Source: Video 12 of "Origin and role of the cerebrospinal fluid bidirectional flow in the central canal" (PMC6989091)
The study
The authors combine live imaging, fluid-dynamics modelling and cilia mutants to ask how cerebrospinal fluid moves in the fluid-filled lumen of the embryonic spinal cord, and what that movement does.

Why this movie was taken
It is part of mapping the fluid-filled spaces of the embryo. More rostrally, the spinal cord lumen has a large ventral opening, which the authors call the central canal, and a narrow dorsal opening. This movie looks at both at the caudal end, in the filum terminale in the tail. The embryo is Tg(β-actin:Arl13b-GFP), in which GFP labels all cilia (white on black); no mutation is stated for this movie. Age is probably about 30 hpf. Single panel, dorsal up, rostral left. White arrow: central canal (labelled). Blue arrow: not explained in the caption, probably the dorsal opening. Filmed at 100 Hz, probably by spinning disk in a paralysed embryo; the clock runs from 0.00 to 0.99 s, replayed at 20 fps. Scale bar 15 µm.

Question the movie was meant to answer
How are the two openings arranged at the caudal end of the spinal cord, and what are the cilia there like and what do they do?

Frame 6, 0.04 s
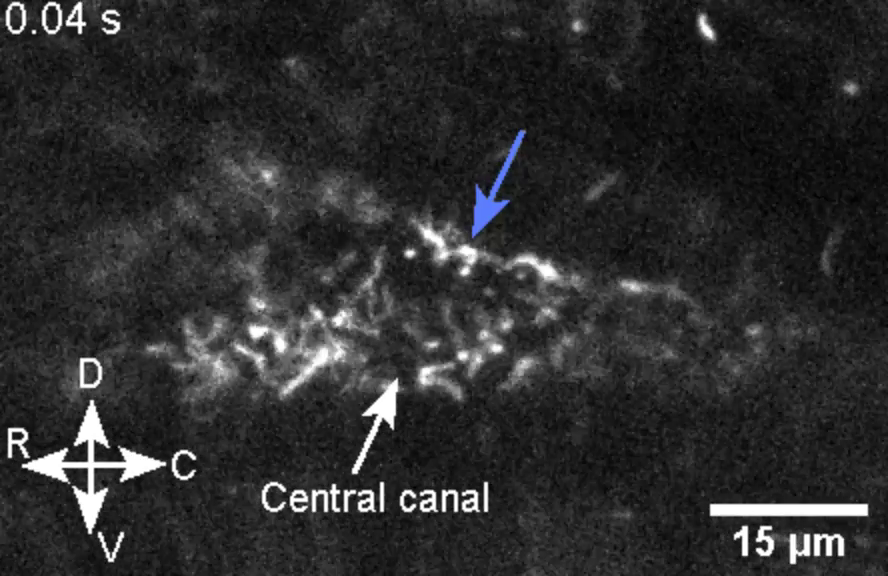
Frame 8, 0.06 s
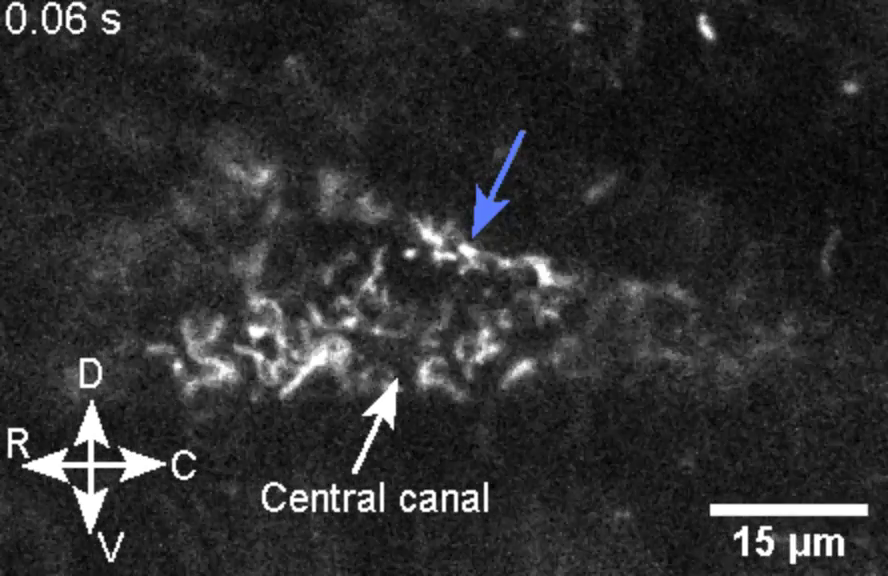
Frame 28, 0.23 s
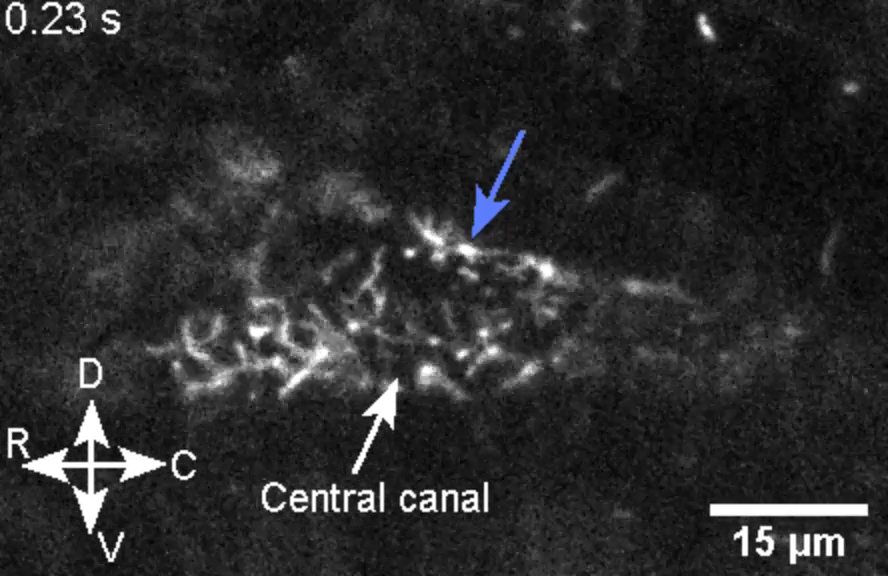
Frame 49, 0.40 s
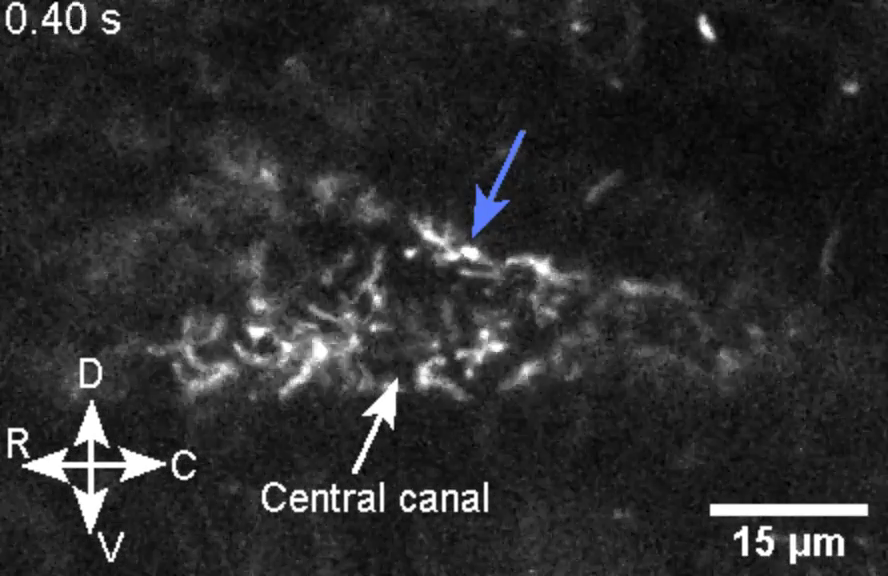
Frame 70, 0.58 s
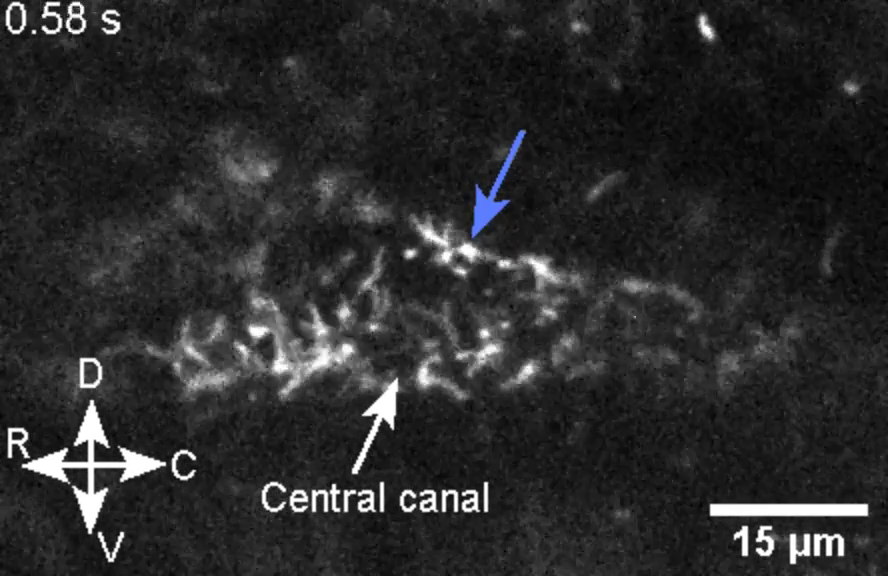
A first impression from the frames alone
A compact bright body sinks, climbs and sinks again, as if turning in a local eddy. Seen: a body about 1 µm across moves smoothly ventrally, dorsally and ventrally again. The kymograph shows two similar descending tracks (about frames 7-20 and 35-45), about a quarter of a second apart. Net rostrocaudal travel is little more than 1 µm. Inference: this is roughly eight times slower than the local 30 ms ciliary repeats, so a particle carried in a standing vortex fits better than a beating shaft. A membrane fragment or a vesicle shed from a cilium would carry Arl13b-GFP. If so, fluid at the caudal end is stirred in place at this spot. A slow cilium tip, or two bodies passing in turn, remains possible.

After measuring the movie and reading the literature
Glowing speck bobs among cilia, cause unknown
At the tail end of one zebrafish embryo's spinal canal, one small glowing speck drops, rises and drops again by about two micrometres in a third of a second, but the movie cannot show whether it is a loose fragment, a fragment turning in a whirlpool, or the tip of a cilium.

Two tests the idea of a loose body needs are missing or failed. The movie has one plane, so a shaft along the optical axis cannot be seen. And averaging aligned on the spot, which shows no shaft, also shows none for 66 positions of a plainly visible cilium tip, so it is no evidence of detachment. No flow tracer is present, so an eddy cannot be measured independently.

What is seen is one spot in one embryo. With repeated images removed it goes ventral 1.9 µm, dorsal about 2.6 µm and ventral 2.0 µm between u6 and u37, files 8-45. Linking is well above frame shuffles (85 against 35 ± 6). With gates of 10.8 px or more an independent linker finds 2 travelling tracks of 59-94, both pieces of this body. With a 9 px gate only the later piece remains, 1 of 55-86. Steps of 12-13 px at u5/6 and u37/38 could be handovers between objects, and after u61 identity is lost.

Is it turning in an eddy? The two descents run 0.33 ± 0.10 and 0.47 ± 0.14 µm rostral of the ascent, which fits one sense of rotation. But the loop is several times taller than wide, is traversed less than twice, and if later images are included the second descent falls within scatter of the ascent. A swinging cilium tip could draw the same figure. The swings are more persistent than reshuffled steps in u6-u37 (p = 0.0009, chosen afterwards), but only marginally over the longer track, and the overall MSD is not unusual. Sideways jitter near the 37 Hz beat of the neighbouring shaft is suggestive, not significant.

I therefore cannot choose between a loose body pushed by cilia (0.33), or carried in an eddy (0.12), and a cilium tip or out-of-plane section (0.35); handover between objects keeps 0.15. The cause is untested.

The source paper uses the movie for anatomy. It already reports bead vortices, modelled recirculation and small vesicles in the canal, so circulating particles are expected. Globs on cilium tips are known with this transgene, and Arl13b-GFP tip shedding is known in glioma culture. What is left as new is one moving Arl13b-GFP spot at the caudal end. The only comparable movie, video 3, gave no clear second case, by a poor test. Fast volumetric imaging with an axoneme marker and a differently coloured bead would decide it.

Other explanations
(1) Tip, bulb or optical crossing of a cilium, largely out of plane, about 0.35, i.e. as likely as my favourite. For: beat-like jitter, a narrow up-down path, irregular beats in the source paper, fluorescent globs on cilium tips in a related paper. Against: slow for a tip beating at about 35 Hz. Untested: depth.
(2) Handover between spots or tips, about 0.15. For: 12 and 13 px steps at u5/6 and u37/38; loss at 9 px gate. Against: shuffle score.
(3) Loose body in a standing eddy (first reader), about 0.12. For: both descents lie rostral of the ascent at matched height, by 0.33 ± 0.10 and 0.47 ± 0.14 µm (u6-37, standard errors ignoring autocorrelation), as one sense of turning would give. Against: a loop only 0.3-0.5 µm wide and over 2 µm high; when later images (to u45) are included the second descent lies 0.1-0.2 µm from the ascent, within scatter; less than two turns; no independent flow measure. A cilium tip could trace the same loop. My first draft said retracing ruled the eddy out; a check does not uphold that.
(4) Brownian motion, about 0.05. For: nearly linear vertical MSD; anisotropy within u6-37 is not significant (ratio 5.0, p = 0.11). Against: persistence p = 0.0009; sideways MSD saturates.
(5) Aliasing: unlikely, since the spot is in successive images; exposure time was not found.

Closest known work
Nearest: PMC6989091 (opened), same movie: bead vortices and extracellular vesicles in the canal. Left as new: only a single Arl13b-GFP spot moving at the caudal end, of unproven nature.
PMC10617989 (opened, passages): same cilia transgene at 3 dpf, globs of fluorescent material on cilium tips by the Reissner fibre; attached, and the fibre is green too.
PMC6219037 (opened, passages): Arl13b:GFP cilium tips pinch off and float away in glioma cultures; excision seen, no canal.
PMC4362204 and PMC11870595 (abstracts only): ectosome shedding in Chlamydomonas; mosaic microflows in brain ventricles.

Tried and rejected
Drift, repeated frames and chance linking as sole cause. Shaft-absence test: positive control failed. Retracing argument against an eddy: not upheld in u6-u37. Anisotropy as proof against Brownian motion: not significant in u6-u37. Jitter spectrum and phase-locking to the shaft (correlations 0.16-0.49, uncorrected): inconclusive. A second spot near x = 375, y = 330 is nearly stationary, then periodic like a shaft. Tracks on box edges in video 3 discarded.

